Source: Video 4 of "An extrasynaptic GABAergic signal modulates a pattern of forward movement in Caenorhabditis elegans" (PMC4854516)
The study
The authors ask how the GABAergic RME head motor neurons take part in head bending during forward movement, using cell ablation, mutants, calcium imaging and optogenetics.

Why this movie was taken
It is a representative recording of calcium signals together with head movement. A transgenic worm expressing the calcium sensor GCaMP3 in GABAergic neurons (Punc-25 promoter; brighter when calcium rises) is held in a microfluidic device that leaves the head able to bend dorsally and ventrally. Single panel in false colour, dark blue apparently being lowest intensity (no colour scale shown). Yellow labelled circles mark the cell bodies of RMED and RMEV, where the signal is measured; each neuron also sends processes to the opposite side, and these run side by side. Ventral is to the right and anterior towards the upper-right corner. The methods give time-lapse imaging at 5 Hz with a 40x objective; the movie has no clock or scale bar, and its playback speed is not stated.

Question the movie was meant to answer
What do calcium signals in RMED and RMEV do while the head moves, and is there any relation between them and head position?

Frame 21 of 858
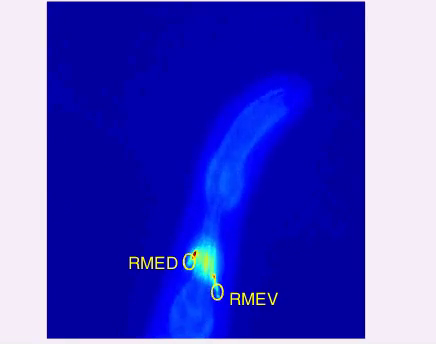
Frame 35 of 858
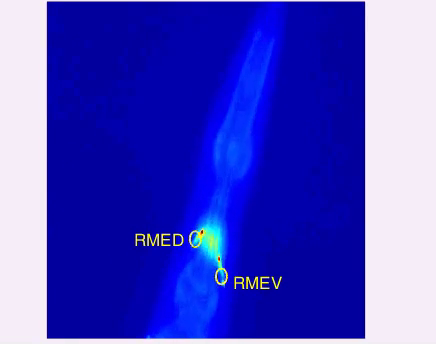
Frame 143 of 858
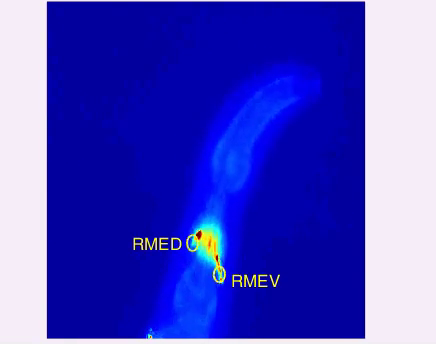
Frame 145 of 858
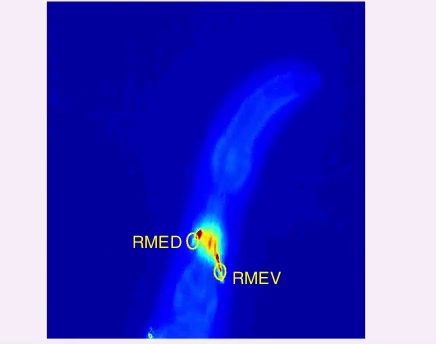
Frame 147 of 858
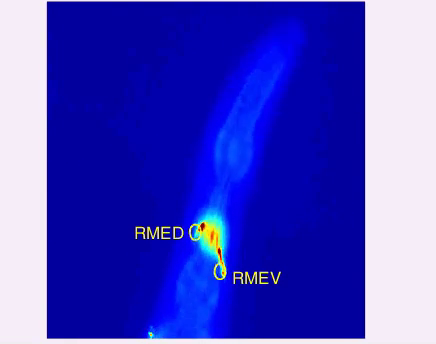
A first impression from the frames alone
Calcium rises cluster at the turn from backward slip to forward slide. Seen: the nerve ring sits far back at or near the start of each bend (21, 221, 307, 483, 636, 725) and moves forward as the signal climbs and the head straightens (35, 235-245, 507-514, 661-685, 734-759). The shallow turn near 808 also comes with the ring set back, without a rise. Forward sliding with a straight head (late in the movie) gives no rise. Established: from other work RME calcium falls during backward movement (PMC6062986). Inference: direction of travel may gate the gain while bend side chooses the cell, so part of the roughly ten-frame lag between bend and calcium could be release from a backward-state suppression rather than sensor delay.

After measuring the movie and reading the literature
Worm's head bends begin as backward slide ends
In one trapped worm all eight bend-linked calcium rises in the RME head neurons began within about a second and a half of the moment the front of the body stopped sliding back and started forward, and depth and duration of the bend alone account for most of the calcium, so control by direction of travel is neither needed nor ruled out.

What cannot be tested comes first. The question is whether backward travel holds RME back. That needs deep bends during retreat, and this animal almost never makes them: seven retreating steps above 8 degrees, two above 12. Cause is therefore open.

What is seen. A worm held in a chip with its head free slips back and forth while bending its head. Ring, pharyngeal bulb and terminal bulb move together. In 8 of 8 calcium events in this one animal the ring is furthest back 0.2-1.7 s after the bend begins, and calcium onset lies within -1.4 to +0.7 s of that turn: before it in four, at or after it in four. Eighty per cent of rising samples occur during forward movement, against 34% of the movie. The peak comes about 3 s later, near the end of the bend. Shallow bends near frame 808 and forward slides without a deep bend give nothing.

What explains it. Bend passed through a threshold and a leaky integrator accounts for 94.3% of calcium variance; a direction-dependent gain adds 0.2% and gives no better pooled held-out prediction (0.916 against 0.922). Lag is 1.0-1.6 s in 7 of 8 events and does not grow when the turn is later. In at least two events calcium starts up during retreat. Onset is also tighter to half-bend than to the turn.

What goes against that. Segment by segment the free gate predicts better in 6 of 9 held-out pieces, and its backward gain is below 1 in 9 of 9 folds. The pooled result hangs largely on the first event, at the movie's edge. RMED lags twice as long as RMEV, from two dorsal bends. A partial gate thus survives, at about 20%; a complete gate fits worst.

Video 5, one other animal, repeats the bias weakly, but its largest forward slides come without full transients, and bend was poorly measured.

The source paper plots calcium and bend for what appears to be this recording (Fig 1G), not axial position, and shows RME transients in immobilised and muscle-defective animals. Figs 2 and 4 were not opened. RME is low in reversals through tyramine (PMC6062986); SMD, which drives RME, peaks at reverse-to-forward transitions in proportion to the turn (PMC7014571). My inference is that deep bends here are post-reversal turns, bringing bend, SMD-driven calcium and forward slide together. It is a correct observation with an explanation that is not needed but not excluded.

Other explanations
1. Backward-state (tyramine) suppression partly gates RME gain and may add to the lag (first reader): about 20%. For: PMC6062986; backward gain below 1 in 9 of 9 folds; free gate better in 6 of 9 held-out segments. Against: pooled held-out prediction is not better, lag does not lengthen with a later turn (n = 8), calcium starts during retreat in at least 2 of 8 events. A complete gate fits worst (0.897). No fall in resting calcium during backward slip (-0.39 +/- 2.52 units/s) is not evidence, as the signal is already at its floor.
2. Mechanical coupling: the bend itself, or its release, pushes the body forward: about 10% as main cause. For: fastest forward jumps as the head straightens (31, 237, 313, 507). Against: backward slip begins seconds before several bends (165-213, 457-481). Forces were not measured.
3. Movement or focus artefact brightening the ring: under 3%. Resting brightness barely follows position, and the lit soma changes with bend side (6 ventral, 2 dorsal).
4. Forward movement itself drives RME: under 3%. Forward slides at 817-853 without deep bends give nothing; velocity-only R2 0.64.

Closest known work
Nearest: PMC7014571 (opened): SMD, the drive to RME, peaks at reverse-to-forward transitions, its amplitude follows post-reversal turn size, and it is altered in reversals; RMED oscillates with SMDD in immobilised animals. Differs: SMD, not RME, in moving animals.
PMC6062986 (opened): RME calcium high forward, low from onset of backward movement until forward resumes, through RIM tyramine and SER-2; low also at the start of omega turns. Same: direction dependence and the gating idea. Differs: tonic levels in free crawling, not lag within a dorsal or ventral bend.
PMC13246447 (opened): reversal, then dorsal or ventral head bend on resuming forward; head-steering dynamics depend on direction; RME climbs through forward runs.
PMC4854516 (source, opened): bend correlation only. PMC8439659 and PMC13661047 (opened): velocity/curvature decoding; RME anticorrelated with AVA.
Left as new: only the timing of RMED/RMEV onset against the slide turn in a head-free trapped worm (8 events, 1 animal).

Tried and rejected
First terminal-bulb template ran into the search edge and gave a false result; redone. Tried: additive velocity term, velocity-only model, full gate, lag explained by delay of the turn, position artefact: none supported. A partial gate was not rejected. Soma traces are noisy because the circles cover only part of the soma, so pooled ring signal, which mixes all RME processes, was used for timing. Not run: refit without the first (movie-edge) event, separate models for the two cells. A whole-brain behaviour atlas was searched for and not found in the open set.

